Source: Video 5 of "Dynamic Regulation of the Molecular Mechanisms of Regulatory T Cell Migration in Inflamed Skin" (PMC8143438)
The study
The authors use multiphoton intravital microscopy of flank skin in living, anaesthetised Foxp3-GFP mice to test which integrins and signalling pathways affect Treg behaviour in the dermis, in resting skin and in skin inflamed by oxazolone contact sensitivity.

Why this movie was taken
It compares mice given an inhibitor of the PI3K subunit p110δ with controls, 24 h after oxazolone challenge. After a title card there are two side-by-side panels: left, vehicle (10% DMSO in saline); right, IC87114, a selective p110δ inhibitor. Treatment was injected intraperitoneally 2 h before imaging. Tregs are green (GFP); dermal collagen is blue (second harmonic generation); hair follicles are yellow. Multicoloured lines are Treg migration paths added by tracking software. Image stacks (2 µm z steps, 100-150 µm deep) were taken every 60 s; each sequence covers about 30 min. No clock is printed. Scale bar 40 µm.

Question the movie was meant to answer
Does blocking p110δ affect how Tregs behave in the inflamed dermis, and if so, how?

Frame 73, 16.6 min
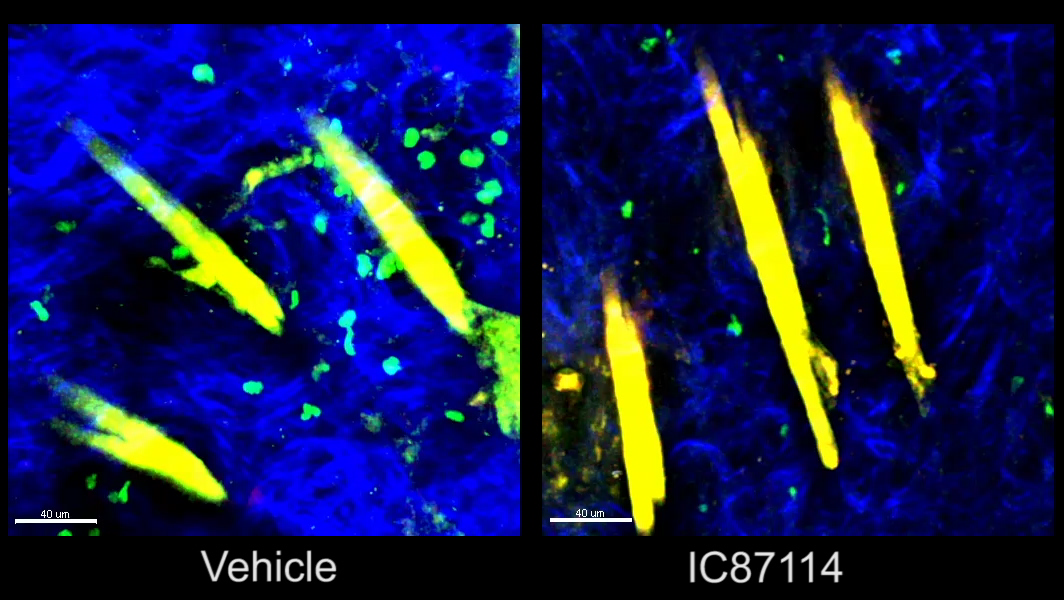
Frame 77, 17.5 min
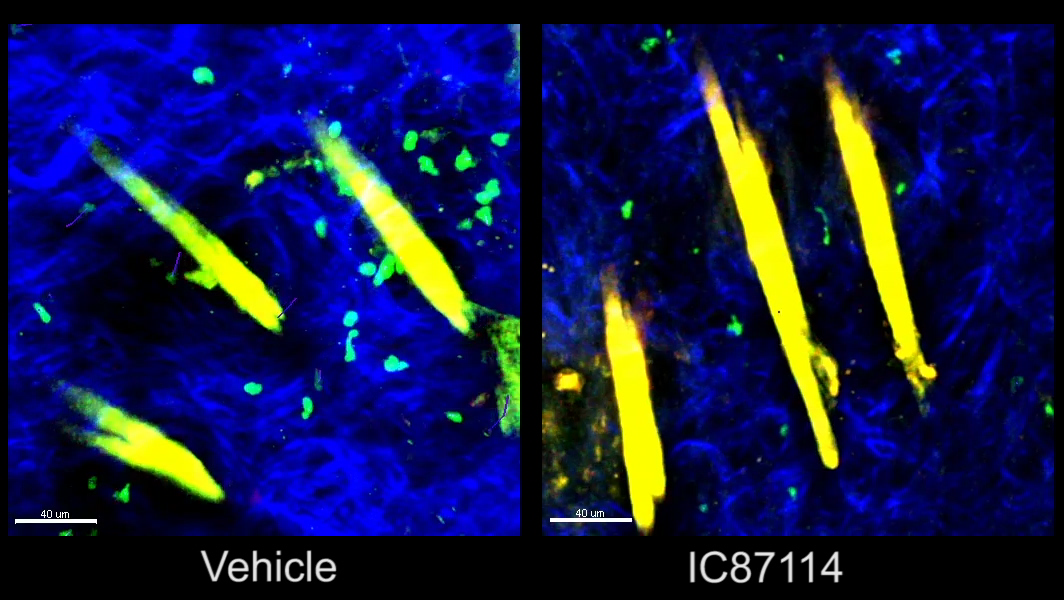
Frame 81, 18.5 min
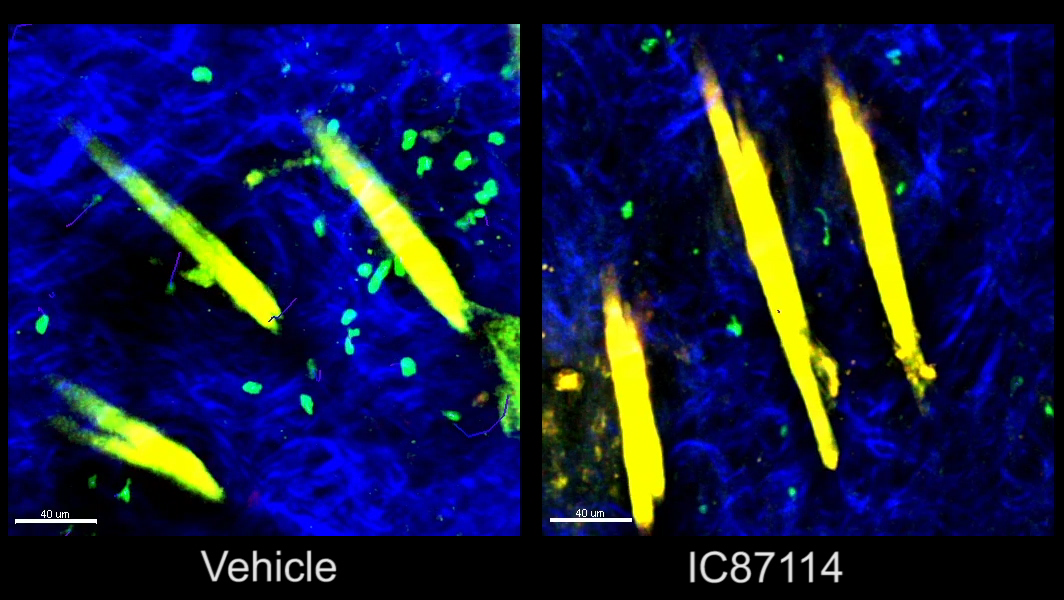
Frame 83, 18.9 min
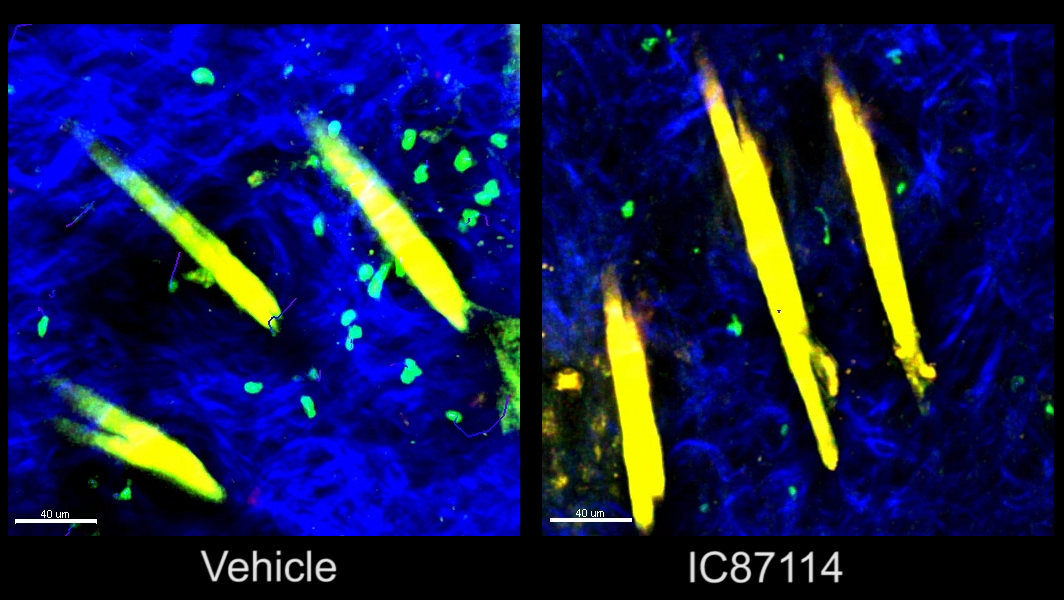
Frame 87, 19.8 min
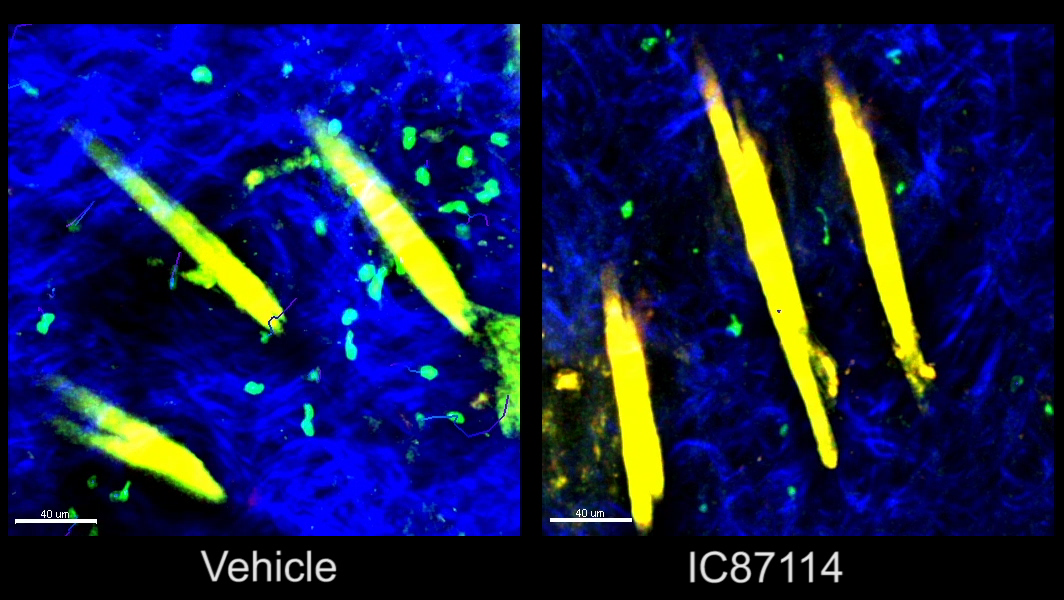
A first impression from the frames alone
Under p110δ inhibition Tregs almost completely lack travel, rather than simply slowing. Seen: in about 29 min of tissue time no IC87114-treated body draws a path longer than a few micrometres and the larger ones stay in place, while many vehicle Tregs make long, turning tracks. Known: p110δ makes PIP3 downstream of antigen, costimulatory and cytokine receptors, whereas chemokine-driven crawling in naive T cells relies largely on DOCK2. Inference: so uniform an arrest suggests that inflamed-skin Tregs depend on p110δ to keep moving, perhaps through continuing antigen or costimulatory input. Alternatives are a sessile starting population, a weakly inflamed field, an action on other leukocytes, or poor tissue condition. There is one field per treatment and few cells under inhibitor.

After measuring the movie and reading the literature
Drug-treated skin Tregs stand still in one field
In the one filmed patch of inflamed skin given a PI3K p110δ blocker, none of 13 green bodies (five or six of them cell-sized) travelled in half an hour, but the paper's pooled data show the drug reduces movement rather than abolishing it, and the patch looks no different from resting skin, so the film is an extreme example of a published effect.

Regulatory T cells patrol inflamed dermis by crawling, and this film asks whether they need the PI3K subunit p110δ to do so. What would settle the cause cannot be tested here: there is one inhibitor field, no view of it before drug, no Treg-restricted loss of p110δ and no marker of perfusion.

The first reader's observation holds. None of 13 GFP-positive bodies in the IC87114 field moved more than 2.5 µm in about 30 min, and their mean squared displacement is flat overall, so the small apparent speed is jitter. Only five or six are cell-sized. In the vehicle field 11 of 29 tracks exceeded 10 µm after I removed the drawn track lines, which had inflated my first count of 17 of 35. The fields differ on all bodies (p = 0.009; 0.037 with matched masks), but not on cell-sized bodies alone (0 of 5 against 11 of 29, p = 0.15). These numbers compare two fields, not two treatments. Drift and repeated frames are excluded, and one drugged cell does change shape.

The wider claim, near-complete loss of travel rather than slowing, does not carry to the population. Figure 8D-F pools more than 300 cells: mean velocity falls from about 2.7 to 1.8 µm/min and migratory cells from about 58% to 25%. A quarter still migrate, and the effect is milder at 48 h and in the innate model. The movie shows an extreme field.

Why it is so still is open. Its 13 bodies resemble uninflamed skin in number, and its motility cannot be told from uninflamed skin, where 1 of 10 tracks exceeded 10 µm (p = 0.43). A sessile or weakly inflamed patch is therefore a serious rival, probably adding to a real drug effect, since the drug also lowers motility in resting skin (Fig. 8A-C). Poor perfusion is possible and untestable. No other movie contains the inhibitor.

The proposed mechanism, continuing antigen or costimulatory input, is already in the paper's Discussion and is untested. The contrast with naive T cells is sound: they rely mainly on DOCK2, with PI3Kγ secondary, and p110δ-dead T cells move normally in lymphoid tissue. ICOS-PI3K control of follicular T-cell pseudopods is a precedent, not evidence in skin.

The one point I did not find in the paper, little shape change in 5-6 cell-sized drugged bodies, is not significant in cell-sized bodies (p = 0.075-0.10), and is shared by resting cells. I score this as a published result shown by an unusually clean example. The decisive test is the same field before and after drug, with Treg-restricted p110δ loss.

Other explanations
(1) Sessile or weakly inflamed field before drug: about 50% likely to contribute, and not excluded. For: 13 bodies v 10-13 in uninflamed skin and 29-35 in vehicle; 8 of 10 uninflamed tracks stay within 5 µm; drug and uninflamed fields do not differ (p = 0.43). A 2 h treatment is unlikely to clear cells gathered over 24 h (inference). Against: Fig. 8A-C shows the drug also lowers motility in resting skin, so a drug effect can add to it. Track counts across movies depend on resolution and masks.
(2) Poor tissue condition or perfusion: 15-20%, untestable. For: position and shape nearly frozen. Against: one cell reshapes; GFP and collagen signals steady.
(3) Small bodies are fragments or debris: likely for several of the 7-8 below 20 µm²; the 5-6 cell-sized bodies are static too, but are too few to differ from vehicle (0/5 v 11/29, p = 0.15).
(4) Drug action on other leukocytes or stroma: not excluded; no cell-restricted genetics in the paper.
(5) Video artefact (repeated frames, drift): under 3%.
(6) Loss of TCR/CD28/ICOS input as the cause: the authors' suggestion, untested; a chemokine- or integrin-linked p110δ pathway fits equally well.

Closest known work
PMC8143438 (opened, main text passages and figures): the source and nearest; same cells, drug, tissue and conclusion; pooled data show a partial effect. Left as new: only the near absence of shape change in 5-6 cell-sized bodies, which is not established.
PMC9627044 (opened, passages): p110δ-dead B cells move with lower speed and directionality in follicles; p110δ-dead T cells show no migration defect in vitro or in lymphoid tissue. Different cells and tissue.
PMC8458560 (opened, passages): naive T motility mainly DOCK2 with a smaller PI3Kγ-Itk part; supports the reader's 'known' statement.
PMC6104813 (opened, passages): recounts ICOS-PI3K control of pseudopod dynamics and persistent follicular T-cell motility; a precedent for a costimulatory route, not Tregs or skin.
PMC8377255 (opened, passages): review of PI3K in T-cell trafficking; no skin Treg imaging in passages read.
PMC7393769 (search summary only): fibronectin and integrin-dependent CD4 T-cell migration in inflamed skin; not PI3K.

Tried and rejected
Repeated or spliced frames: duplicates are the same in both panels and the 30 points are distinct. Drift: under 0.4 px. Bleaching or focus loss in the drug panel: green 35.8 to 36.3, blue 56.9 to 53.8; vehicle blue fluctuates more (96-127), so part of the vehicle shape change may be focus. Tracker blindness: same script finds travelling vehicle cells. Overlay contamination: found on re-checking; removing thin lines cut vehicle cells above 10 µm from 17/35 to 11/29. My earlier statement that uninflamed skin held two cells moving about 20 µm was withdrawn: after line removal 1 of 10 tracks exceeds 10 µm (14.8 µm), and the frames show one drawn migration path. Drug-specific shape arrest: not claimed, for the reasons under the novel case.

